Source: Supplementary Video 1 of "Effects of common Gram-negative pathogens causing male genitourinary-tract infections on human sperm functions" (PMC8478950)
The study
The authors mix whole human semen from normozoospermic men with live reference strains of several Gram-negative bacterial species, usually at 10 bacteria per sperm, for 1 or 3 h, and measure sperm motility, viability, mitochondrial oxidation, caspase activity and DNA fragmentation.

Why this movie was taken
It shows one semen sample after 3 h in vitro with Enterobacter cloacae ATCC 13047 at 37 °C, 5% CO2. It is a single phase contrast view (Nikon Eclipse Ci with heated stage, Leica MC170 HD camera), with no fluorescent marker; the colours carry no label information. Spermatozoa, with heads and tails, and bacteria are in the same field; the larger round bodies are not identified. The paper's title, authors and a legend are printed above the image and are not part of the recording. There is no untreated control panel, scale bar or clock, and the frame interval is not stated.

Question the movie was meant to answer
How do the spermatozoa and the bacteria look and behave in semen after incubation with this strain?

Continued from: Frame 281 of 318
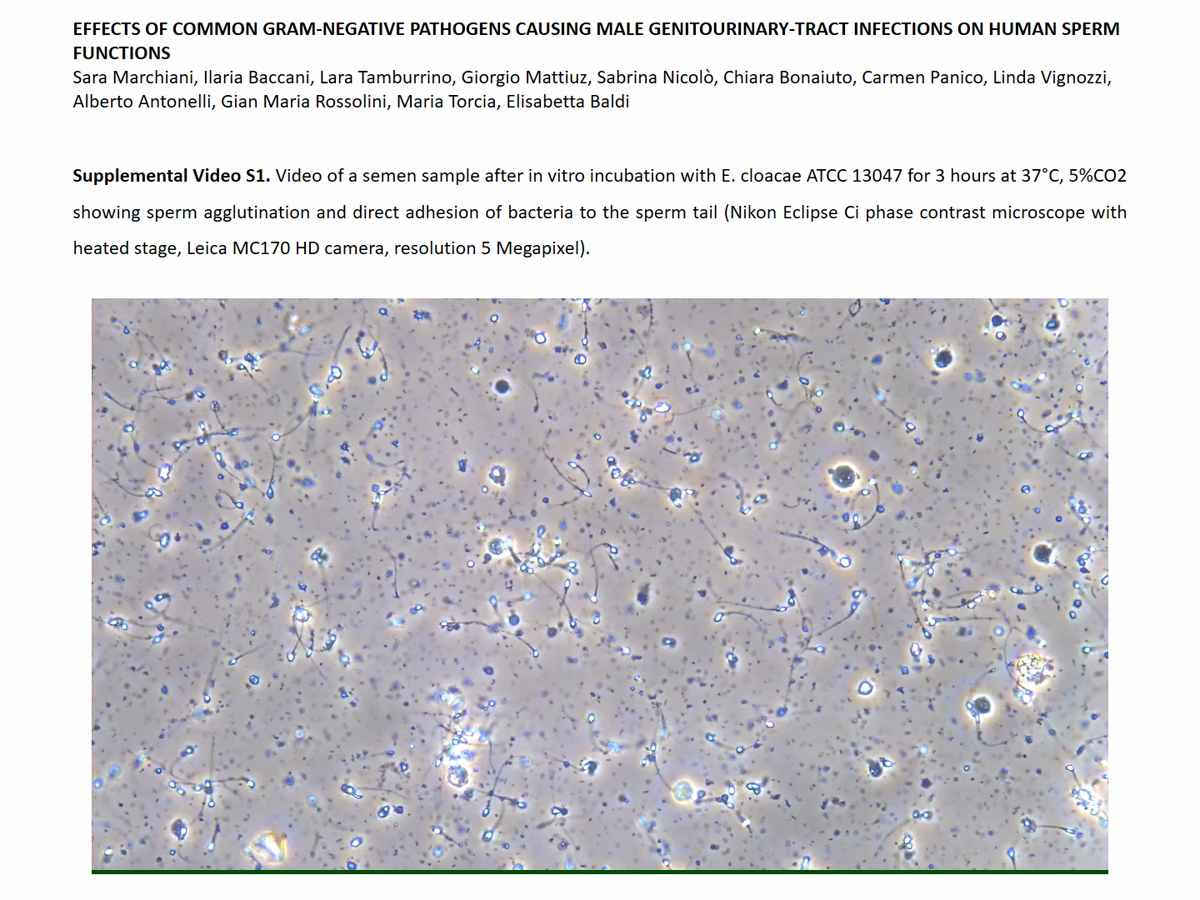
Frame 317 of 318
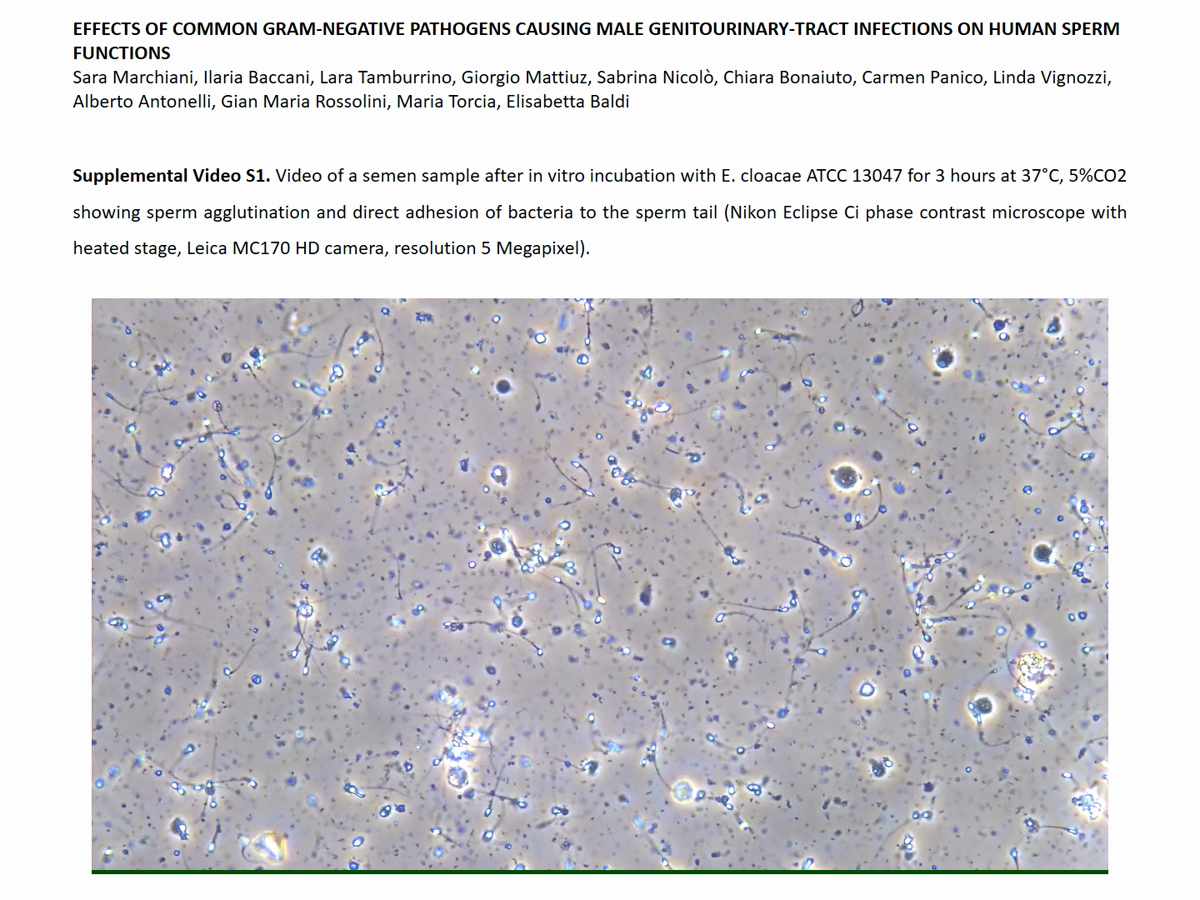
The aggregates last to the end, yet motile sperm still come and go around them, so agglutination here is stable in its core and active at its edges. The joined pair swings widely, finishing with both tails drawn straight back toward the tail framework and the heads fanned outward, as if pulling against a hold. Beside it, the sperm carrying a second bright body on its tail arrives from the right and ends close to the held sperm's head. This edge of the tangle has thus collected moving cells from both sides, though the last arrival is not shown to be bound.

The smaller cluster to the left of the central tangle looks longer because the sperm that passed beneath its bright round body now hangs with its other heads. In contrast, the swimmer that crossed the upper-left group moves clear of it, and another above the tangle swims away with a small particle by its head.

The sperm on the round body beside the granular clump never changes its curve, so holding and loss of beating coincide there. Most single sperm remain in place. The movie supports persistent agglutination with poor progression, but cannot show that E. cloacae caused either, or that bacteria form the links.

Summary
Sperm swim when dynein, powered by ATP, bends the flagellum, but a cell held at one point pivots instead of advancing. This semen was already agglutinated at frame 1, after three hours with E. cloacae, and the main groups persisted to frame 317. Held cells kept working in some of them: heads and outer tails shifted in the central tangle beside a dark round body, and a sperm held beyond the neighbouring straight-tailed tangle beat its tail clearly (frames 121–161). A minority still swam. Two sperm joined side by side, with a dark clump at their necks, reached that tangle by frame 81, worked through it by frame 201 and stalled on its far side from about frame 231. Another sperm, towing a clump, entered a cluster on the left and stayed among its heads by frame 281. Other swimmers touched groups and left. A sperm on a round body kept one tail shape throughout. Most cells made no net progress. Elapsed time is unknown because the frame interval is not stated.

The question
Partly answered. The sperm are in stable, mixed head-and-tail groups that change mainly at their edges. Some held cells still beat, a few single or paired cells swim slowly, and most others, including singles, do not progress. Small particles consistent with bacteria are abundant. Specks keep their places along tails that drift (frames 3–317), and a clump stays at the necks of the swimming pair through repeated swinging, so some material really is attached to sperm, which fits the adhesion stated in the legend. Phase contrast at this magnification does not identify it as bacteria, and bacterial swimming and bridging between sperm are not demonstrated. With E. coli, adhesion followed by agglutination and motility loss is known in human sperm (PMC2850135). With no untreated sample, neither agglutination nor poor progression here can be assigned to E. cloacae.

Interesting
First, contact has different outcomes. The joined pair and the clump-towing sperm ended in groups, whereas a sperm that met a three-headed cluster (frames 45–137) and one that crossed an upper-left group (frames 241–317) moved on. Attached material might make a sperm stickier, but these are few cells and confidence is low. Labelled bacteria, with many tracked encounters scored by bacterial load, would test this.

Second, lack of progress has several causes. Some apparently single sperm drift alongside round bodies, while others hardly move (frames 1–317). The drifters are probably immotile and free, the others stuck to the glass; confidence is moderate. Viability staining and non-adhesive chambers, with untreated semen alongside, would test this.

Third, a sperm lies on a round body with a free tail that does not beat. If the body is a leukocyte, this could be early phagocytosis or simple adhesion of a dead cell; confidence in the holding is good, in the mechanism low. CD45 and viability staining with higher-magnification time-lapse would help decide.

